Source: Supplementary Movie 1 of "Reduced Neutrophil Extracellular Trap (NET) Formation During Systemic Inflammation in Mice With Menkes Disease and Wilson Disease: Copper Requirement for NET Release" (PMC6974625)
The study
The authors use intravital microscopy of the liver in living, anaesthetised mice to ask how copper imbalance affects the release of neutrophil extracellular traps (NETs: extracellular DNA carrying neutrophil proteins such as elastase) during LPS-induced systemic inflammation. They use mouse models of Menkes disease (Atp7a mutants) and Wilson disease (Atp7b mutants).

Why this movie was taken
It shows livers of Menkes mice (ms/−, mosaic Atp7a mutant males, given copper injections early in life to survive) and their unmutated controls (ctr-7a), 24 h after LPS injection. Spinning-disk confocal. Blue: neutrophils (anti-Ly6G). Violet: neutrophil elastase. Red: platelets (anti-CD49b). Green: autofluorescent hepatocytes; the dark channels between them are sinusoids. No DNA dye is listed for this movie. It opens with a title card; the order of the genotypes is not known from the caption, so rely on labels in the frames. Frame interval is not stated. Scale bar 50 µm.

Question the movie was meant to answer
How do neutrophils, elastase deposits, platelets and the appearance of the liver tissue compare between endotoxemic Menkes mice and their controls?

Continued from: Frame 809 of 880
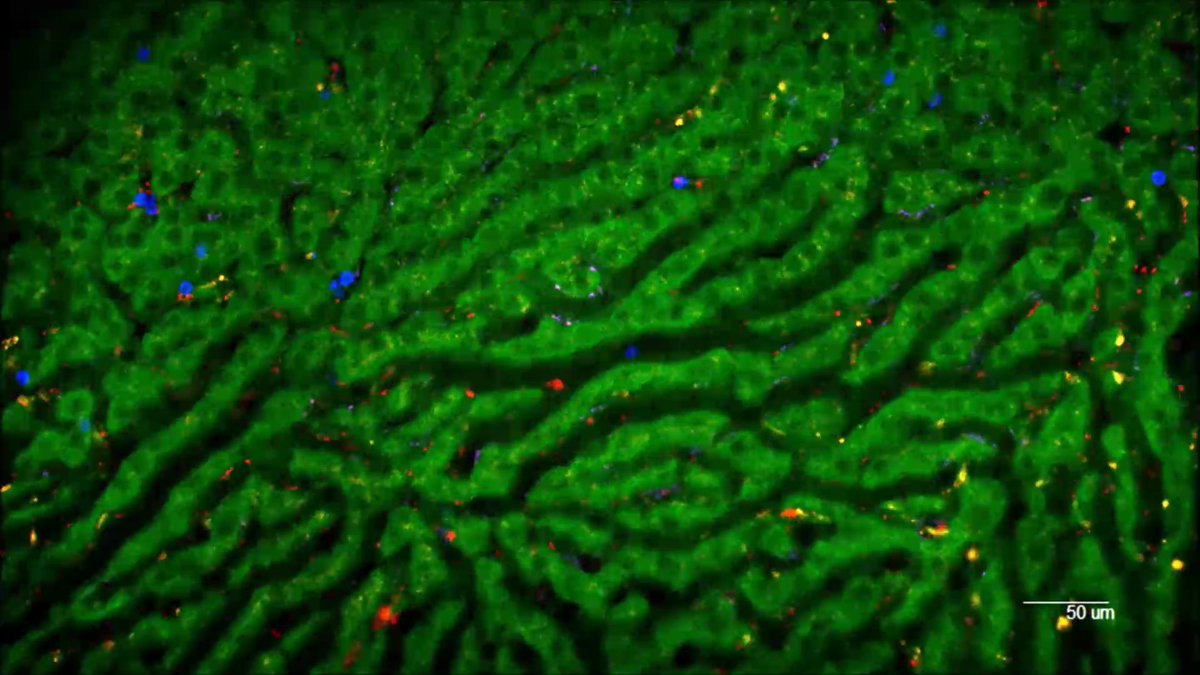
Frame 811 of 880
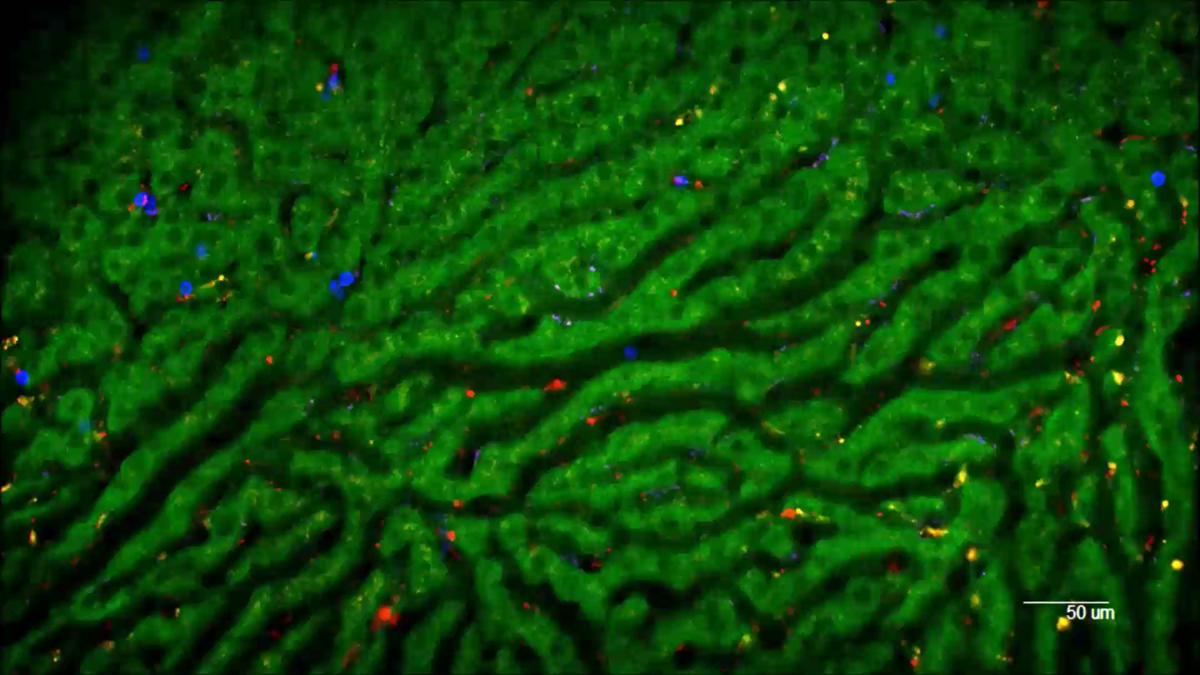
The platelets in this Menkes liver keep moving past elastase that stays put, and the two are only loosely associated. One elastase trace in a narrow sinusoid has platelet signal over it at first and almost none by the end, while platelet signal appears beside another trace; neither deposit shifts. Contacts this brief look more like passing or weakly held platelets than stable capture, although a slight focus change could also remove a speck from view. The control, also at 24 h, did show platelets concentrated beside elastase, so age since LPS alone would not explain a weak association here; sparser deposits or fewer neutrophils might.

A few platelet clumps do hold at sinusoid walls, and one in a wide sinusoid now looks slightly drawn out along the vessel, probably by flow. Most neutrophils stay lodged. Faint, elongated Ly6G signal is more evident around one platelet clump, perhaps a neutrophil squeezing past it or fragments sticking there. A neutrophil beside platelets higher in the field also becomes clearer, but arrival cannot be separated from refocusing.

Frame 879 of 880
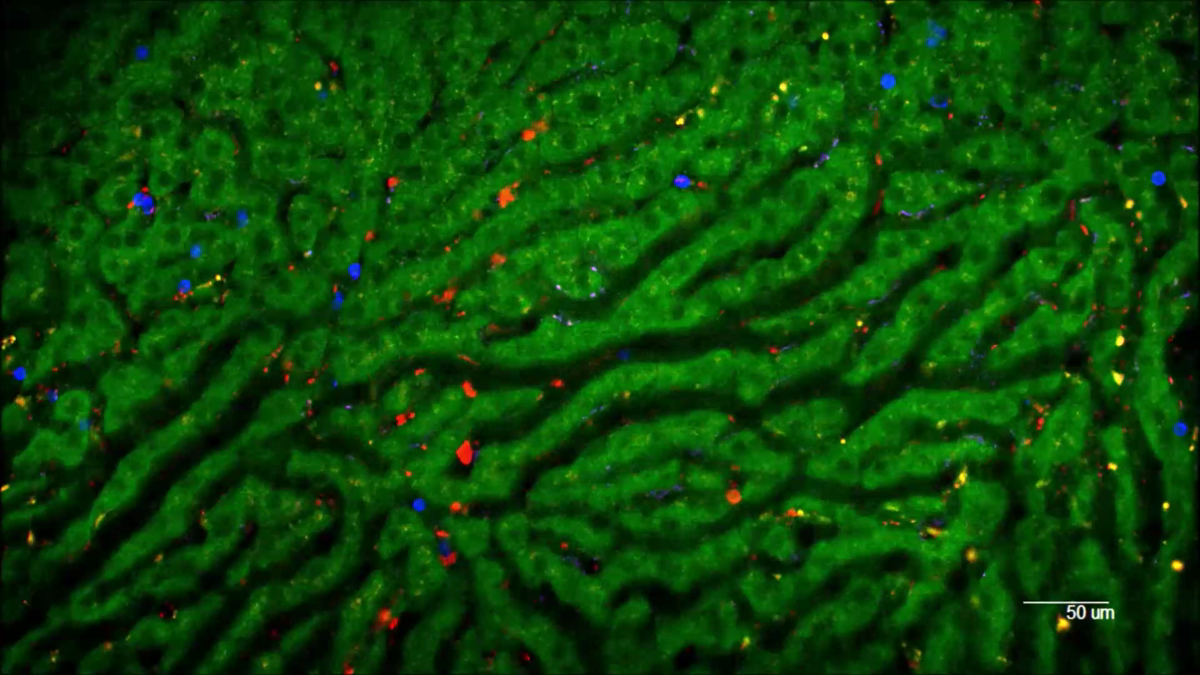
Platelets in this Menkes liver begin accumulating in larger clumps near the end, while the elastase deposits barely change. Platelet signal stays sparse at first, then in the last fifth or so of the clip it roughly doubles. One clump lodges beside an existing elastase trace in a sinusoid and grows to about 14 by 10 µm, remaining through the last frame, as about ten other sizeable clumps are present by the end, many in vessels with no elastase beside them. Elastase was there first, so this clump cannot have triggered that deposit. Capture by it is plausible, but simple trapping in narrow vessels would look similar and better fits clumps forming away from elastase.

Platelet signal also thickens on both sides of a lodged neutrophil lower down. A rounded, cell-sized CD49b signal elsewhere could be an NK cell.

Two touching neutrophils separate by about 19 µm, probably by crawling, and one streaks through a wide sinusoid, showing that blood still flows there. A few others appear, raising the count from about 10 to 16, without obvious new elastase trails. That is still about a quarter of the control's, and hepatocyte plates remain continuous, so the contrast between the two fields persists.

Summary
In endotoxemia, neutrophils lodge in liver sinusoids and can release elastase, free or bound to NET DNA, onto the vessel wall, where platelets may bind. The frame interval is unknown, so times are frame numbers. Captions fill most of the file; control liver (ctr-7a) appears at 421–633 and Menkes liver (ms/−) from 753, both 24 h after LPS.

The control field held about 60 neutrophils and many beaded elastase traces. On one side, neutrophils and platelet patches gathered where hepatocyte plates looked dim and irregular. The Menkes field held 11 neutrophils, rising to about 16, and far less elastase. In both, the traces kept their place while some neutrophils crawled, left or appeared, so the elastase is anchored and probably mostly predates the recording.

Platelets passed as changing specks in the Menkes liver, so flow continued. Between about 855 and 879 platelet signal roughly doubled and larger clumps formed, one beside existing elastase. Hepatocyte plates stayed continuous and many sinusoids open.

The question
The movie answers this for one field per genotype. At the start of each clip the Menkes field has about a fifth of the control's neutrophils and roughly a fifth of its elastase area, with brighter, more regular hepatocyte plates. Total platelet signal starts similar; it then falls in the control, partly perhaps through fading, and rises late in the Menkes liver. Neutrophil numbers differ five- to sevenfold at every brightness cut-off tried, whereas elastase, platelet and tissue brightness depend more on display settings and depth. Without a DNA dye, the elastase is consistent with NETs but does not prove them. One field per genotype cannot represent a group of animals.

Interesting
1. Elastase falls roughly in step with neutrophil number: about 21 µm² per neutrophil in the control and 26 µm² in the Menkes field (425, 755). The Menkes deficit may therefore lie in recruitment or neutrophil supply rather than release per cell. My confidence is moderate to low, because source cells may have left. Blood and marrow counts, and transferring normal neutrophils into Menkes mice, would test it.

2. Elastase persists where neutrophils are absent, in both livers. I am confident of the persistence, not the cause. DNase alone would be a poor test, since in infected livers about half the elastase stayed after the DNA was gone (PMC4389265). Staining DNA and histones early and late, and blocking von Willebrand factor, would show what was laid down and what holds it.

3. Platelets were several times commoner beside elastase than at nearby sites in the control, but not clearly so in the Menkes liver, where clumps nevertheless enlarged late (855–879). Narrow vessels might trap passing aggregates without NETs. I am fairly sure of the accumulation and unsure of the mechanism; colour overlap could inflate the control result. Thrombin inhibition and a platelet-specific marker such as CD41 or CD42b, which would also exclude NK cells, would help.

